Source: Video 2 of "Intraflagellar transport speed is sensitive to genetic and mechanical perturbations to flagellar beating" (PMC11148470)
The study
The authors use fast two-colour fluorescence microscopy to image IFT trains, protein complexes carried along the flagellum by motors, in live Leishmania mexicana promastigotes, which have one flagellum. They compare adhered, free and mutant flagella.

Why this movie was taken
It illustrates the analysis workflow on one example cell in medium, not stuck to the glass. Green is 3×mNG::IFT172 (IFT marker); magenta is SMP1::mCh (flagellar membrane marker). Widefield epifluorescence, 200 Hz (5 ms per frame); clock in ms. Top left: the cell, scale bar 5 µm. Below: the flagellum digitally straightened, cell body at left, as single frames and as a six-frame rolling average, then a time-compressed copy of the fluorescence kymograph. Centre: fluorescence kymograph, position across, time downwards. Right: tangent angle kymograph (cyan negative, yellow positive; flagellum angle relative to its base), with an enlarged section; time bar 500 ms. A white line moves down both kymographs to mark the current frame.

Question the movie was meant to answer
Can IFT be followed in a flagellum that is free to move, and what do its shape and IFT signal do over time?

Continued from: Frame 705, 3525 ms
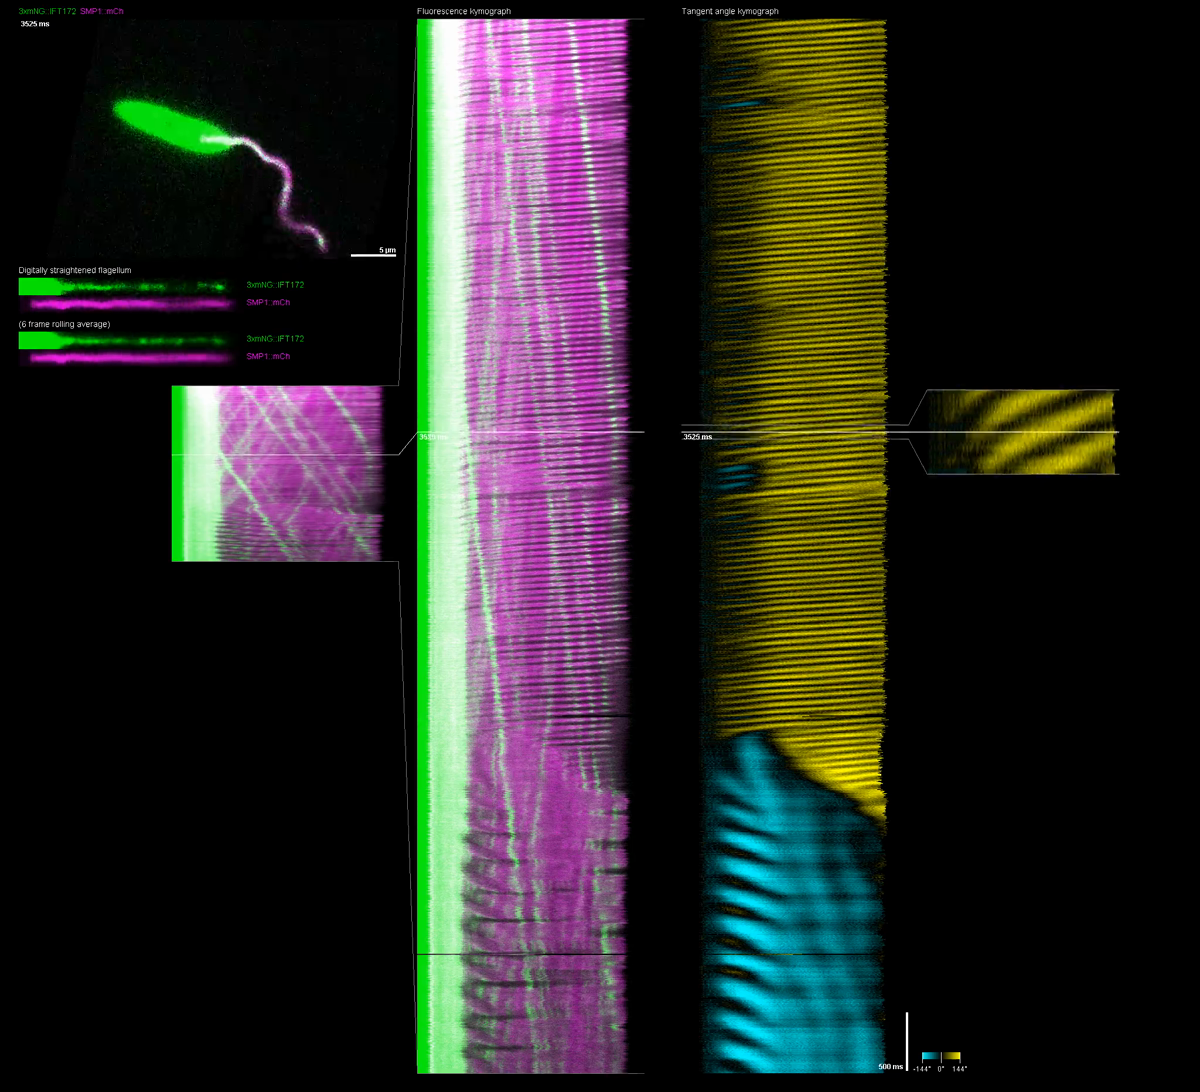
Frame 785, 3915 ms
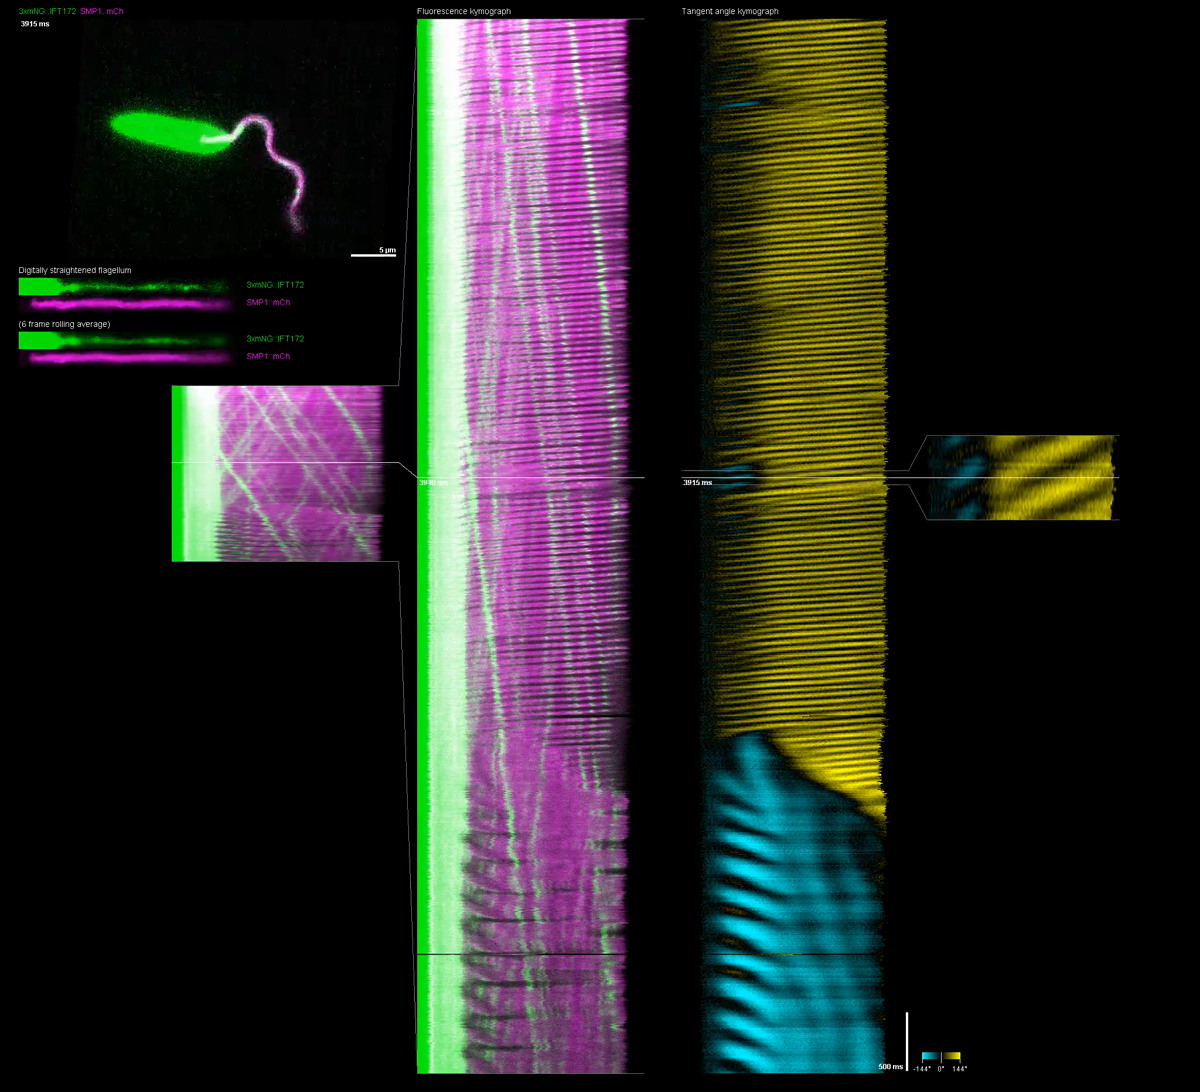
The proximal flagellum briefly bends the opposite way while the rest of the axoneme keeps its tip-to-base beat, now through about six or seven more cycles. From roughly 3.8 s, tangent angles near the base dip negative on successive beats, and the first free stretch rises into a higher arch. The negative patches slope like the other stripes, so they belong to waves arriving from the tip, but the positive phase of each wave now stops about a third of the way up the shaft. Between dips the angle returns only to near zero, which suggests that the standing basal bend has shifted. Local dynein imbalance is a possible cause, but cell roll could change the projected angle similarly.

The newly emerged IFT172 train advances about 0.5 µm along the arching region without a visible pause, so altered basal curvature does not block it. The leading train has stopped advancing since about 3.5 s, roughly 1 µm short of the membrane's end. It has probably reached the tip region: in adhered flagella of this study, trains halt there for several seconds, and trypanosome IFT proteins spend 3–4 s at the tip [PMC4015504].

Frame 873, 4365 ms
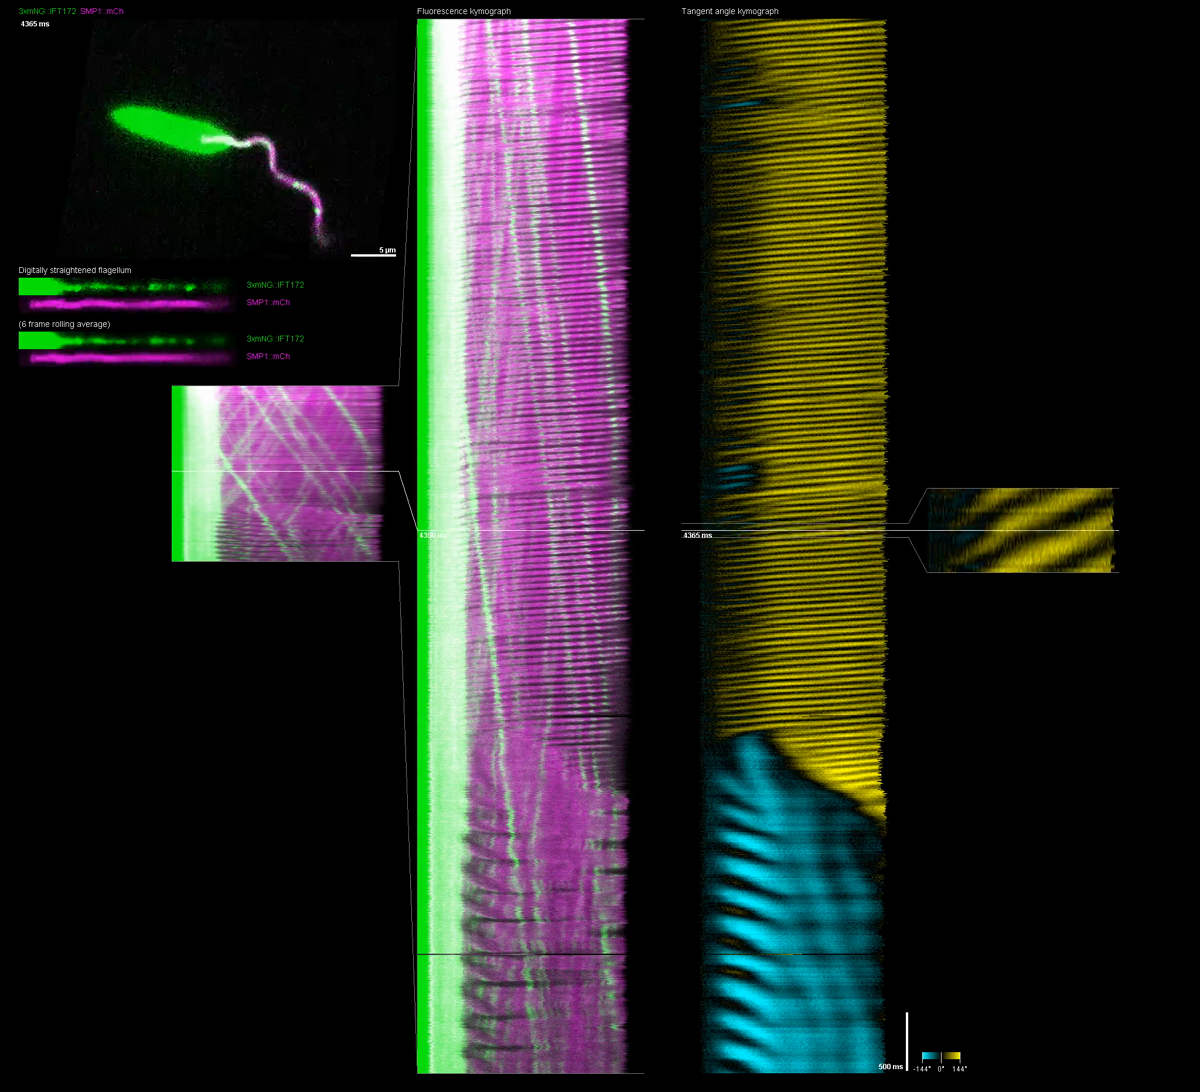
The standing bend near the base re-forms while the axoneme makes about seven more tip-to-base beats, so the excursion was a temporary shift on top of a persistent oscillation. The last strong negative dip comes at about 3.97 s. A long, strong positive wave then runs right to the base at about 4.0–4.1 s, and the distal shaft spaces its next wave by roughly 100 ms instead of 60, so the excursion ends with a brief break in rhythm. The high basal arch flattens and the flagellum swings closer to the cell's long axis; only faint basal negatives return later. Probably a slower bias in bending relaxed, perhaps through dynein activity or elastic recoil, though out-of-plane rotation could contribute.

The newly emerged IFT172 train advances about 0.5 µm, near 1.2 µm/s, as the base reshapes. The leading train's spot does not advance: it brightens again around 4.2 s at the same place, roughly 1 µm from the membrane's end. That supports a halt at the tip region rather than loss of the train, and no return track leaves it.

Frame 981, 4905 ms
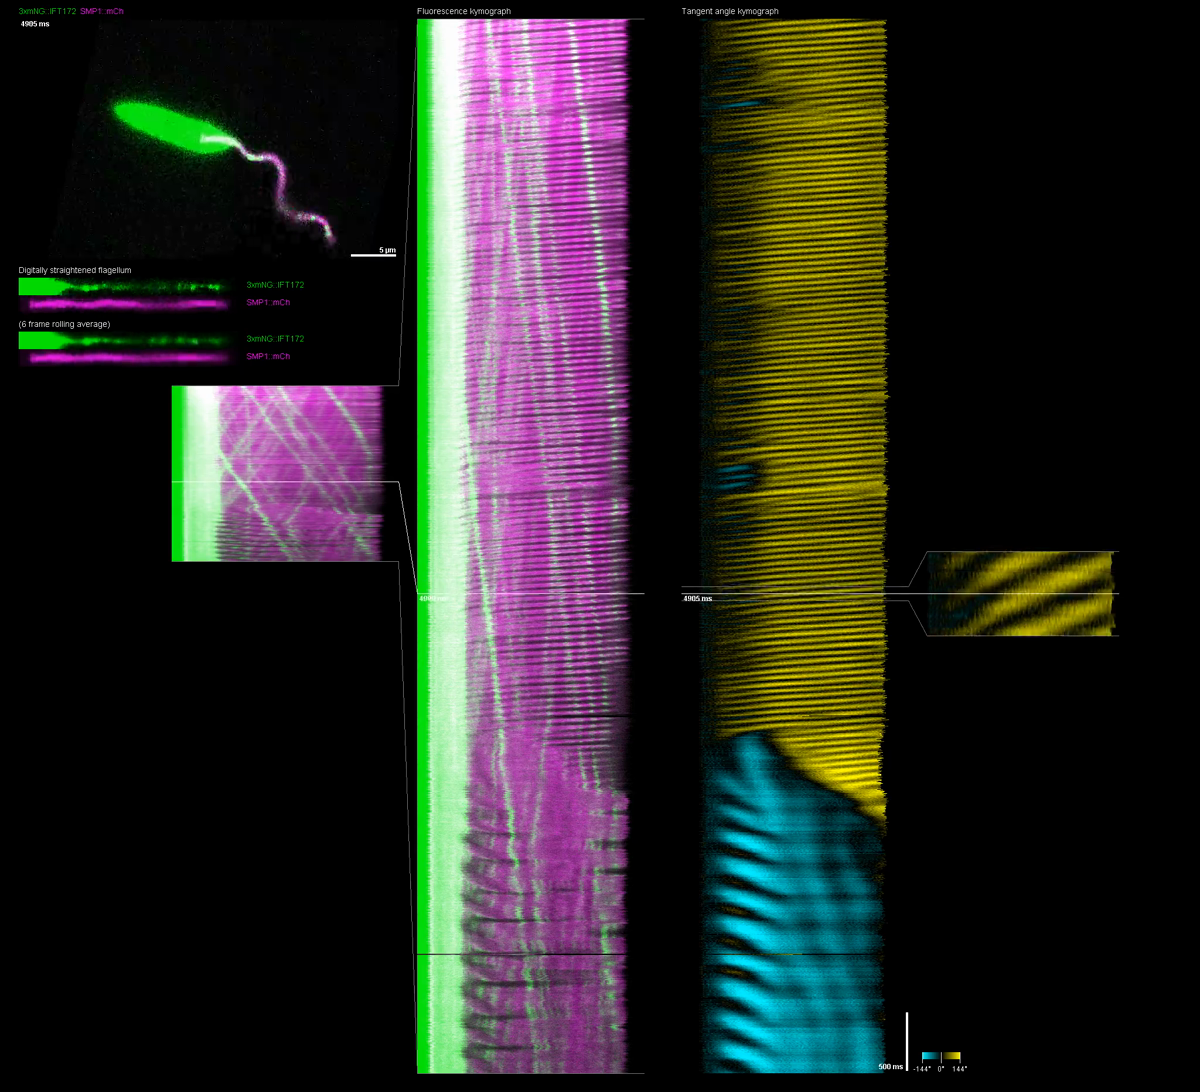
The axoneme settles back into its tip-to-base oscillation for about nine or ten more beats, near 18 per second. The basal excursion therefore left no lasting effect on wave initiation, which fits the waves starting distally. In other *Leishmania* work, tip-to-base waves need outer dynein arms [PMC12637542], and different docking proteins attach these arms in the proximal and distal axoneme [PMC11971395]. A similar asymmetry probably underlies this beat, although dynein is not labelled here. Only faint negative angles flicker near the base.

The newly emerged IFT172 train moves faster here, gaining about 0.9 µm at some 1.8 µm/s, and outbound trains farther along keep a similar pace. The distal flagellum comes back into focus: SMP1 is now clear almost to the tip, with several distinct IFT172 spots beneath it. Weak IFT172 signal persists where the leading train halted, about 1 µm from the end, and fades through the interval. Whether the train is being dismantled, mixing with other material or merely dimming out of focus cannot be told, and no clear return track can be linked to it.

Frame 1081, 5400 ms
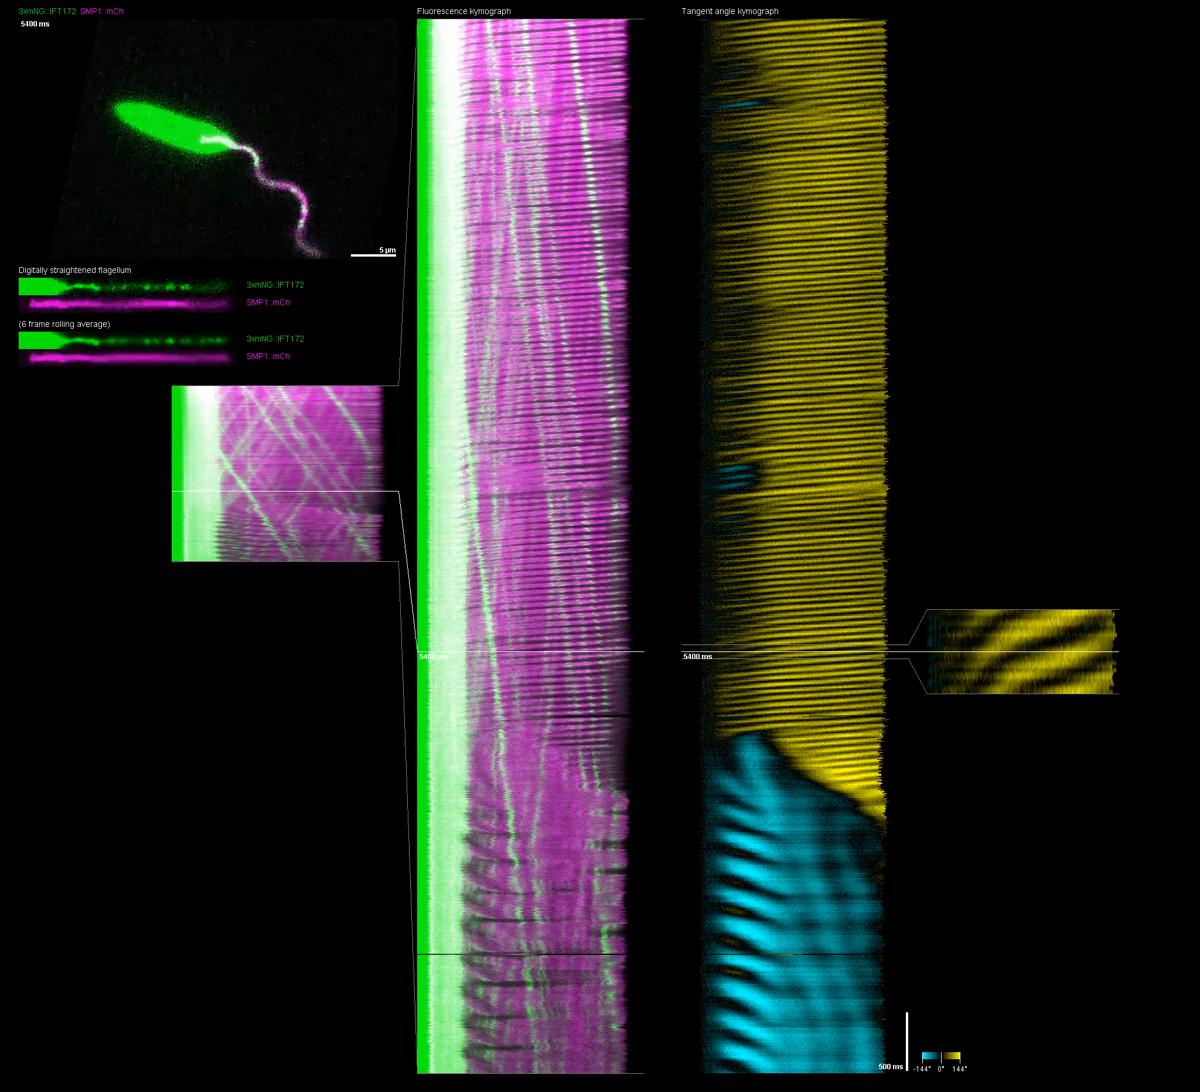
The axoneme makes about eight or nine more tip-to-base beats, with no clear drift in rhythm or wave direction. Signals can switch this oscillator in related systems: calcium reverses waves in demembranated *Crithidia*, but in *Leishmania* cAMP does so, while tip-to-base waves persist in micromolar calcium [PMC5110981]. Nothing in the visible beat suggests such a signal acting now, and neither messenger is measured. The weak basal angles still flicker around zero.

The newly emerged IFT172 train gains about 0.9 µm, at some 1.8 µm/s, and at least two outbound tracks continue in the distal half, so transport remains active throughout.

In the current frame the distal SMP1 and IFT172 signals fade together. Two markers dimming at once suggests that the tip is leaving focus, so train unloading or turnaround there cannot be judged.

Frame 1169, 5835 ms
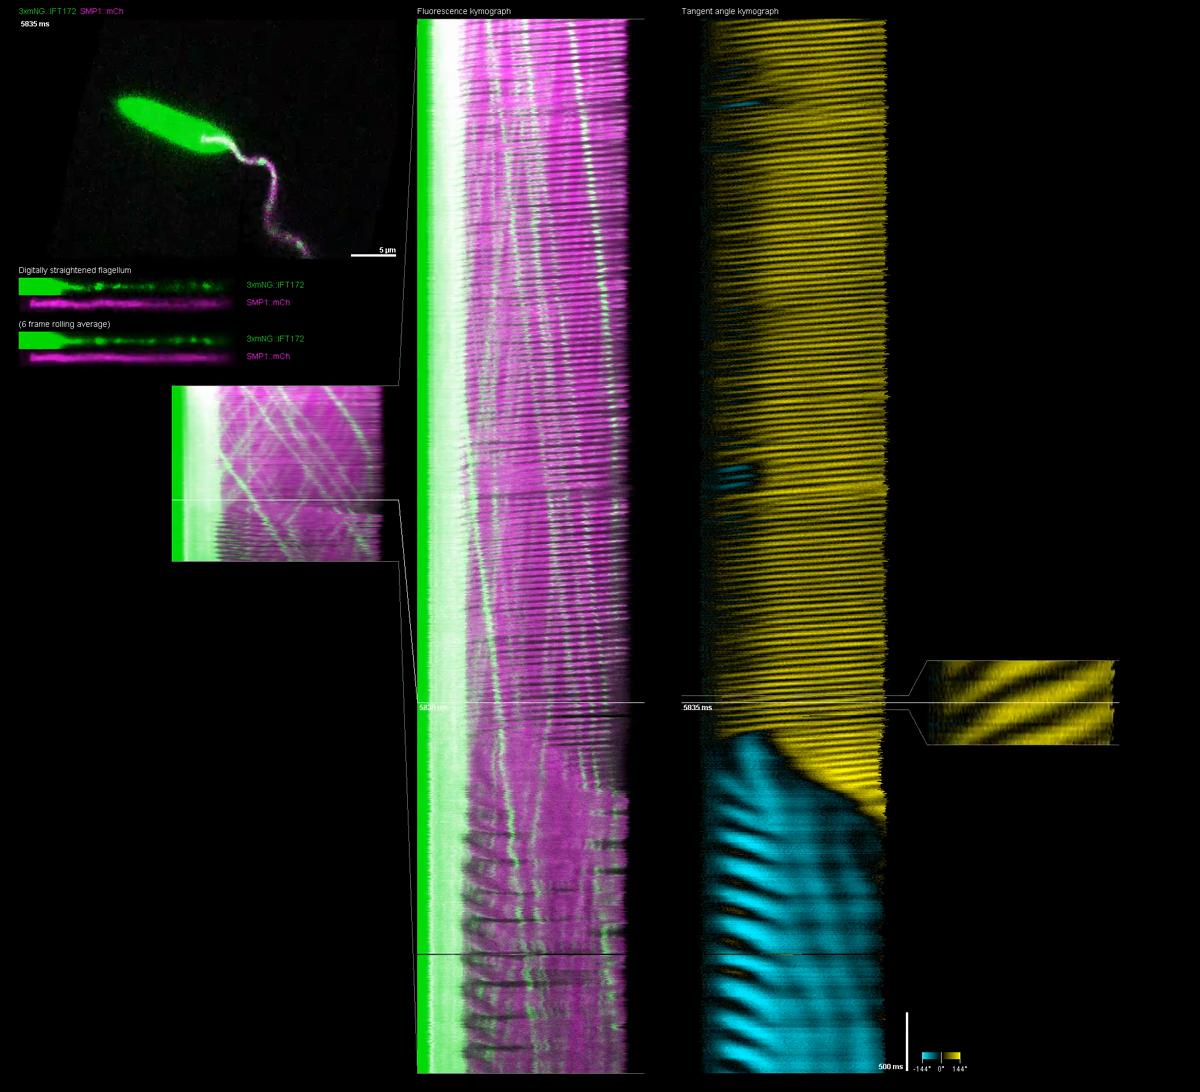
The axoneme makes roughly seven or eight more tip-to-base beats at about 17 per second, so it is still in its forward-swimming oscillation. Bends keep starting distally, with no base-to-tip wave competing with them and no lasting negative angle near the base. Any signal preparing another mode is therefore either absent or still too weak to alter the visible beat.

The newly emerged IFT172 train gains about 0.5–0.6 µm at roughly 1.2 µm/s. Its pace varies between intervals although the beat does not, and there is no pause. IFT172 spots reappear along the distal half, showing that trains remain there although distal SMP1 is dim. The dimming is probably defocus: the last micrometres look blurred as well as faint, while SMP1 stays bright nearer the cell. Arrivals and turnaround at the tip therefore cannot be judged in this interval.

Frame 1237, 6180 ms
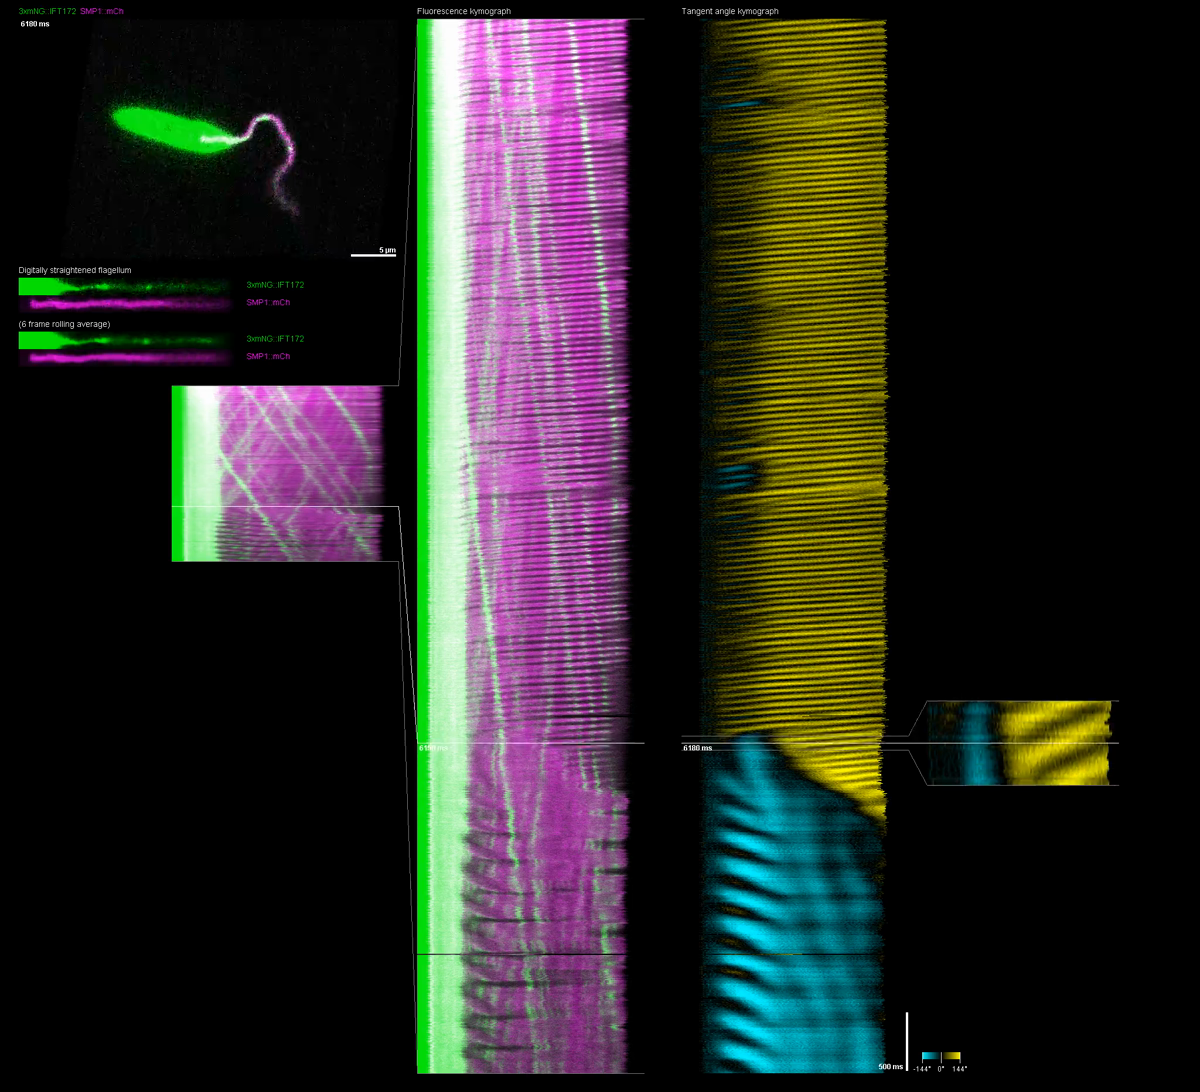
The flagellum has begun to switch modes, and it starts from the base. After about five more tip-to-base beats, a reverse bend forms near the cell body at roughly 6.1 s. Negative angles there first follow the passing wave, then within about 50–100 ms stay put as a continuous band, as the proximal shaft rises into a tall arch. At 3.8 s the negative angles returned to near zero between beats; now they persist, so dyneins on one side probably stay favoured instead of alternating. A stalled tip-to-base wave is also the described first stage of this switch in other *Leishmania* [PMC7595685].

The distal axoneme still beats tip to base, but its waves fade at this bend, so two states coexist along one axoneme. In *Leishmania*, cAMP turns the beat base-to-tip [PMC5110981], so a rise in it is a plausible trigger; the movie does not report it.

The tracked IFT172 train continues outward through the onset, gaining about 0.4 µm. Farther out, an inbound train moves toward the base as the switch begins. Distal spots are blurred, probably by defocus.

